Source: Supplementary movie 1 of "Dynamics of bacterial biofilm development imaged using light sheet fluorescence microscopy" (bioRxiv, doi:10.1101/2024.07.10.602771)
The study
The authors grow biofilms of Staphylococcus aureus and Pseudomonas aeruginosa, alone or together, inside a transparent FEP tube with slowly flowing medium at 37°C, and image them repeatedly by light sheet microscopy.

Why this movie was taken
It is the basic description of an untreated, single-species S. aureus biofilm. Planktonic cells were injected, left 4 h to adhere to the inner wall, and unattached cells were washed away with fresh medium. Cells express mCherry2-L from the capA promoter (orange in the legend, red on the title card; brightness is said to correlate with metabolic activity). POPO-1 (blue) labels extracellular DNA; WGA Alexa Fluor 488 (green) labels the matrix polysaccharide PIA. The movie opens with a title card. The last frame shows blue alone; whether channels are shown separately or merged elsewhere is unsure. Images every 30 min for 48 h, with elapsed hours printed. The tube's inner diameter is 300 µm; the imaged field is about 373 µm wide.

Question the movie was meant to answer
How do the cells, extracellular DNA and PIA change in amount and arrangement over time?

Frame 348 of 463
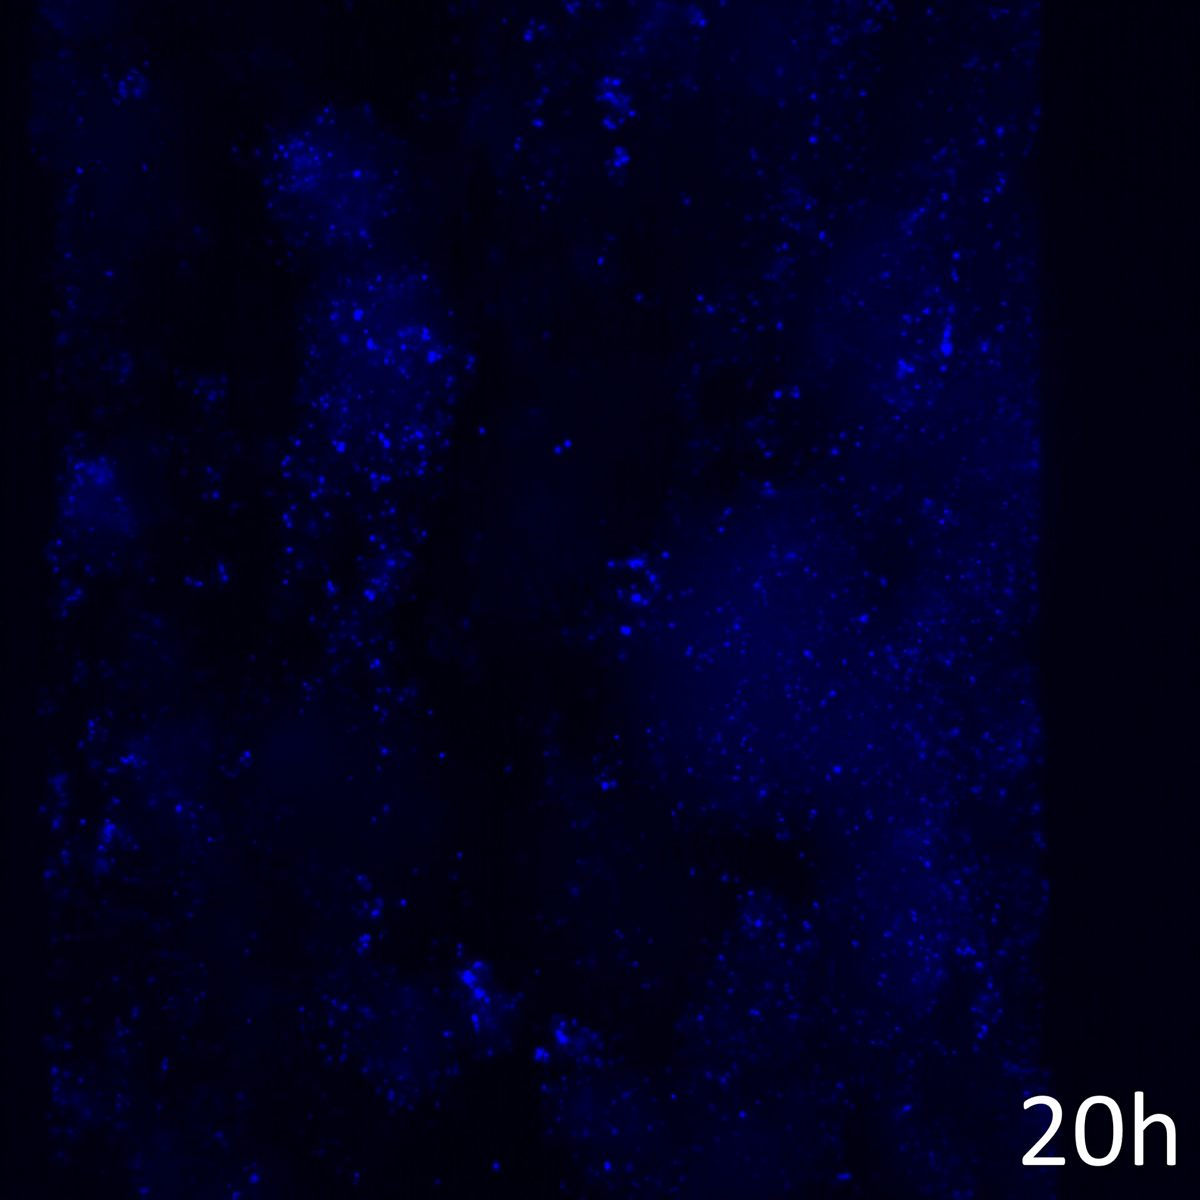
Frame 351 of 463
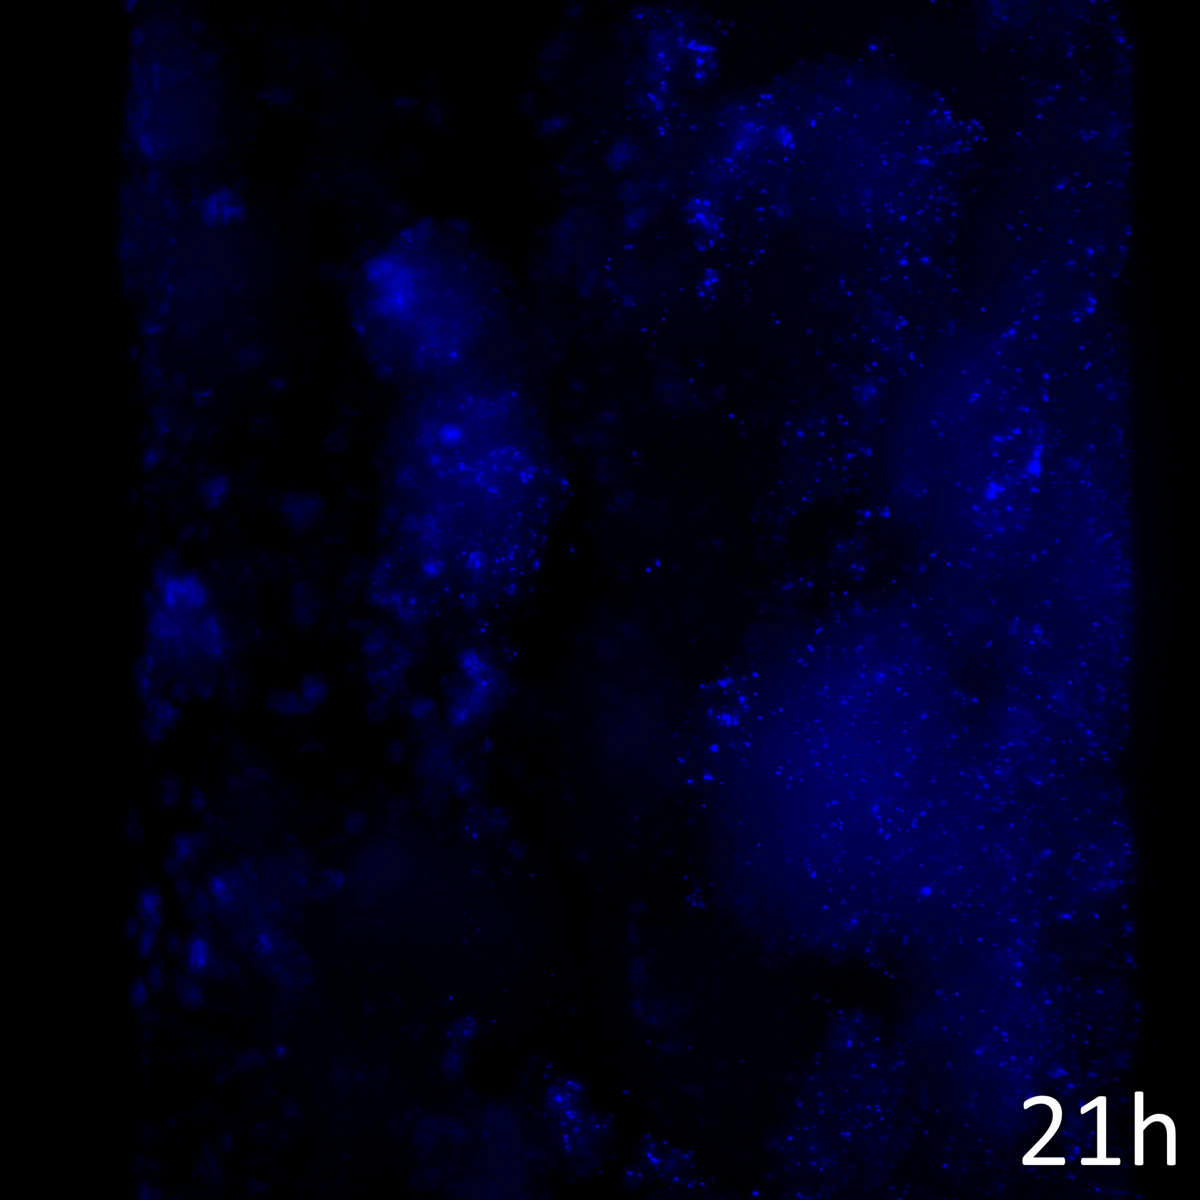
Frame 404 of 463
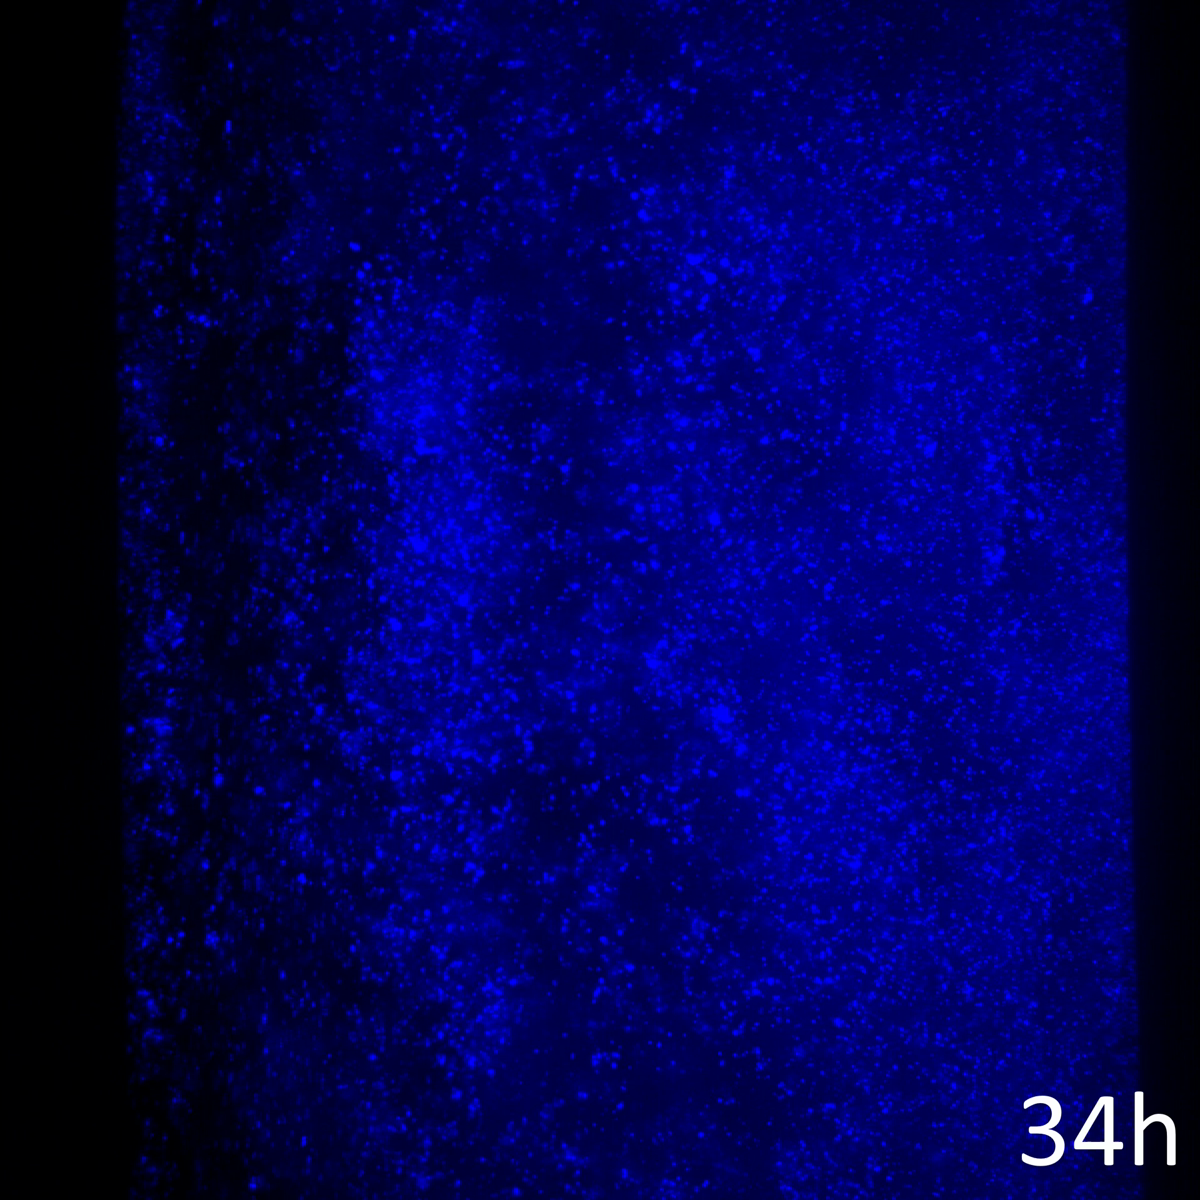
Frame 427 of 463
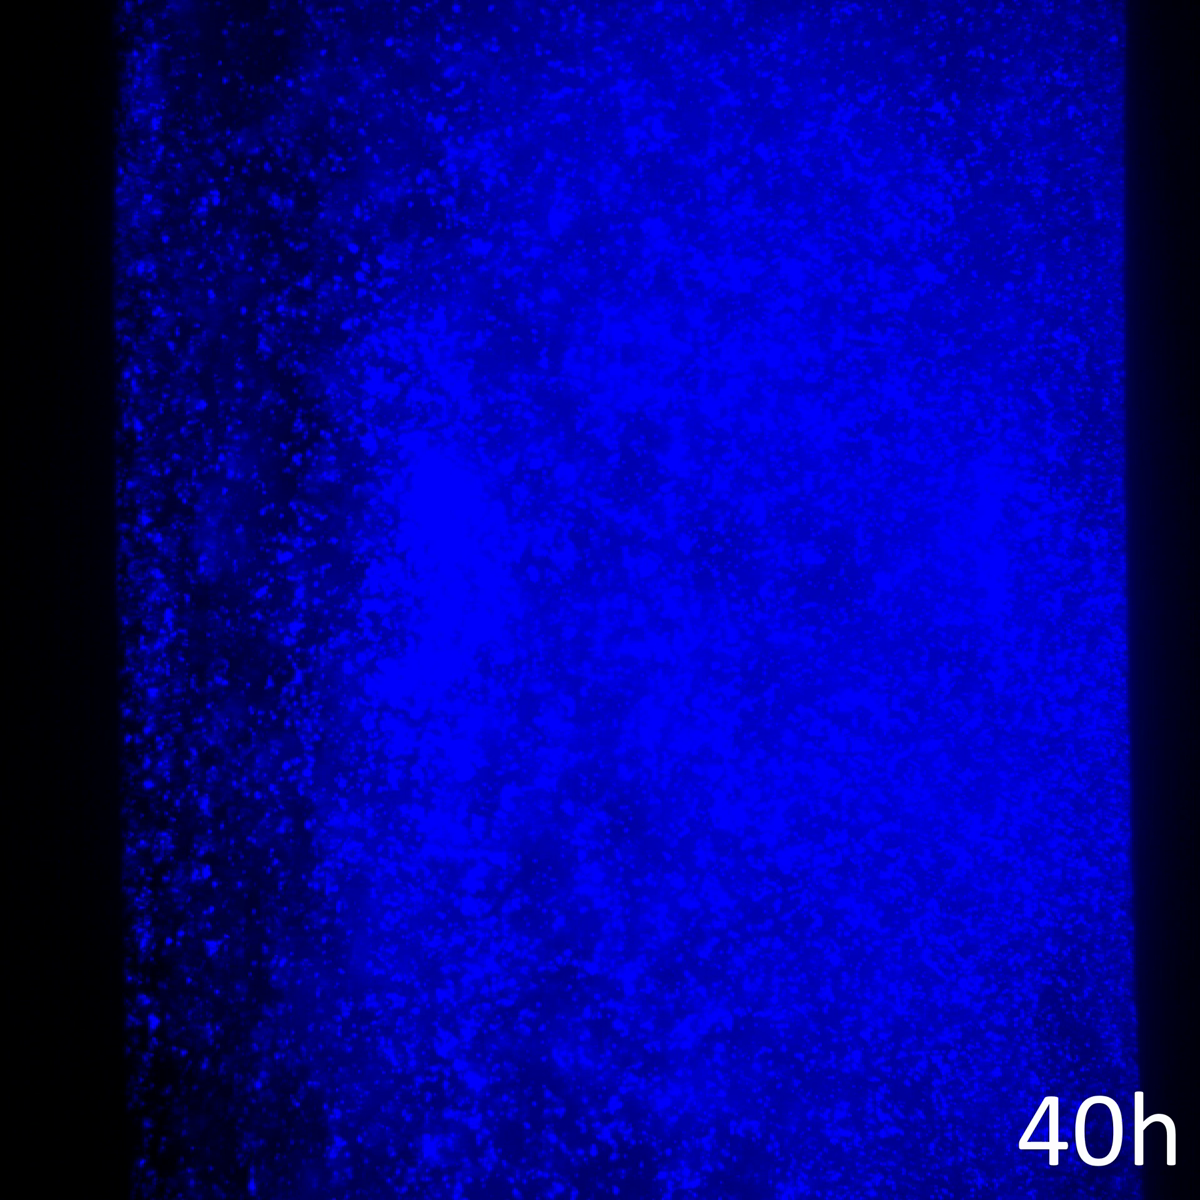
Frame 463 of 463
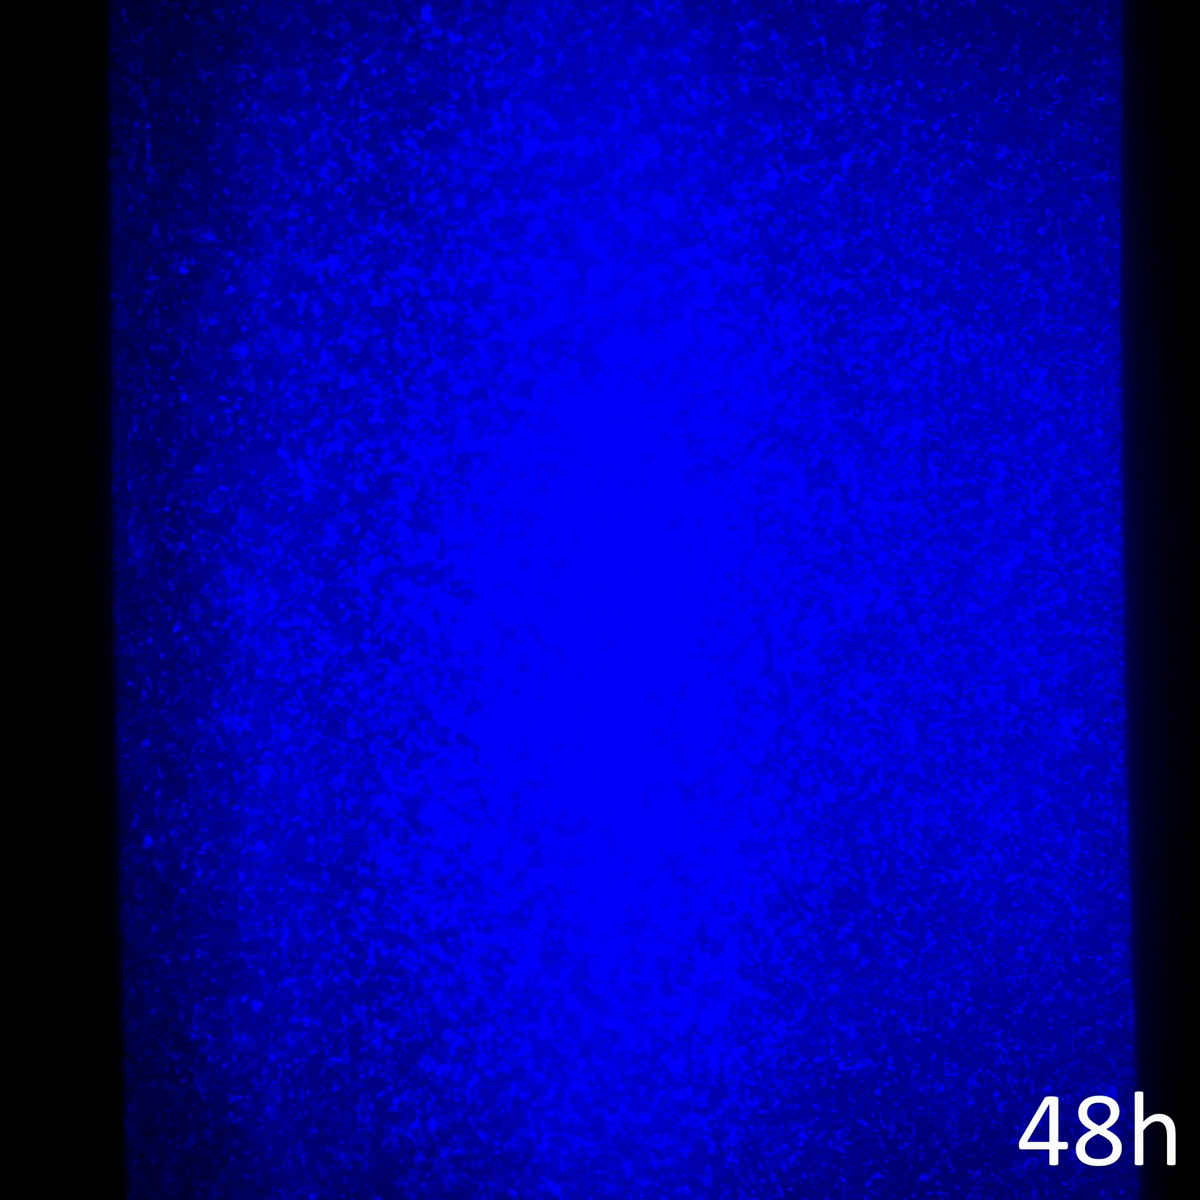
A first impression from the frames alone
A DNA-poor strip marks in advance where the biofilm will later come away. Seen: from 34 to 40 h this strip stays dark between POPO-1 puncta while the bulk brightens, yet the merged view at 40 h (frame 199) shows it full of mCherry2-L- and WGA-positive biomass. From 42 to 45 h a cleared channel opens inside the strip, while the DNA-rich bulk holds. Established: extracellular DNA can cross-link staphylococcal matrix. Inference: low DNA may be a mechanical weak line that PIA alone does not secure. The alternative is that a hidden flow path both rinses DNA away and erodes the cells.

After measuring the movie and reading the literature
Biofilm broke inside, not along, a DNA-poor lane
In one tube, the lane where a staphylococcal biofilm came away at about 41-43 h was poor in extracellular DNA beforehand, but the break ran through equally DNA-poor material and one of two earlier large openings lay in the same lane, so regrowth after repeated clearing is the likelier reading, with cause untested.

The decisive tests are missing: flow was not imaged, DNA was not varied, and there is one tube. What follows is a reading of one final clearing and the openings before it.

From about 34 to 41 h a strip beside the left wall is bright in cell and PIA label but poor in POPO-1, then opens into a channel. That is seen. Whether low DNA marked or caused the break is the question.

Coarsely, it marks it: low blue beforehand gives AUC 0.81-0.82, against 0.92-0.93 for distance from the wall. The break, however, does not follow a DNA border. Columns from 184 to 264 px had the same blue (84-90) and blue/red ratio (0.38-0.40), yet those up to 216 px were lost almost wholly and those at 248-264 px hardly at all. About 13 um of DNA-poor, cell-rich biofilm was left standing.

The lane also has some history. One of two earlier large openings, at about 27 h, lay in it and then refilled; the other, at 21 h, lay further in. Low blue predicted neither (AUC 0.49, 0.50). Blue fell with the 27 h opening. So the strip at 34-40 h may simply have been young regrowth. The paper places active cells at the exposed surface, and its five-day cross-section shows a filled side and a nearly bare wall. I favour a lane that clears and refills, about 55%; flow as the agent is inferred.

Several measurements go against this. Low blue did predict both steps of the final opening (0.77, 0.68). Low blue/red was above 0.5 in all six openings or steps. A weak DNA residual survived position in 6 of 6 frame pairs (-0.04 to -0.14 for blue). Earlier-clearing maps were not themselves corrected for position. Two of three treated runs lean towards the DNA link. All three large openings come with a field-wide loss of texture, so they are not purely local.

The movie itself limits the case. At 41 h tube edges shift 3-7 px and background changes, so 'the bulk holds' cannot be verified. Afterwards the two halves disagree: the channel ends at 44 h in one and persists to 46 h in the other.

The paper reports cell release preceded by rising eDNA, but not this strip. S. aureus loss and regrowth under shear and nuclease control of eDNA and sloughing are known. No other movie offers a fair replicate. What is left as new is a description of one lane in one tube. Replicate tubes, DNA per biomass in 3D and flow tracking would decide.

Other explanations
Instrument or display change makes much of the event (about 20%). For: texture loss, edge shift and background change at 203, mismatched clocks, saturated channels, maximum projection of a tube. Against: the channel goes on evolving over later images in both halves; the 27 h opening stays in register within 1 px.
Low DNA is a mechanical weak line (about 12%). For: low B marks the zone coarsely (AUC 0.81-0.82; the lowest tenth of tiles all lie at x <230 px); weak residual in 6 of 6 frame pairs; 2 of 3 treated runs lean this way. Against: no DNA step at the break, equally DNA-poor material stayed, low B predicted 0 of 2 earlier large openings.
Nuclease- or agr-driven dispersal (about 8%). For: established in S. aureus. Against: strip blue rose 40 to 88 from frame 176 to 202, with no prior fall.
Something else, or a mixture (about 5%).

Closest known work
Nearest opened: PMC12844980 (passages): S. aureus under controlled shear shows growth, sudden 'exodus' loss of coverage and sometimes regrowth. Same: loss and regrowth under flow. Differs: surface coverage over 10 h in phase contrast, no DNA stain in the passages read. PMC11237449 (passages): nuclease controls S. aureus eDNA, erosion and sloughing; it supports DNA as binder, with no spatial DNA map before loss in the passages read. Abstract openings only: PMC6960292 (nuclease-mediated exodus), PMC2329812 (agr-triggered detachment). Intermittent flow paths in porous-medium biofilms are a lead from memory; checks returned no such paper, so untested. Left as new: only the description, in one tube, of one lane that is DNA-poor, opens at 27 h and again at 41 h, with the second break inside the DNA-poor zone.

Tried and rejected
Matched the halves by blue texture: good to frame 211, then out of step. Tested low B, R, G, B/R and position over six frame pairs, with and without position controlled; tiles are not independent, so no p values are given. Tested four earlier openings, two large and two small. Tested whether the 21 h opening predicts the final lane: it does not. Searched for a bulk slide at 41 h: no peak above noise, neither shown nor excluded. Checked wall puncta across 41 h: barely above null (0.12 against 0.10), not relied on. Compared losses in movies 5 and 6: confounded by treatment, 2 of 3 runs lean towards the DNA link.

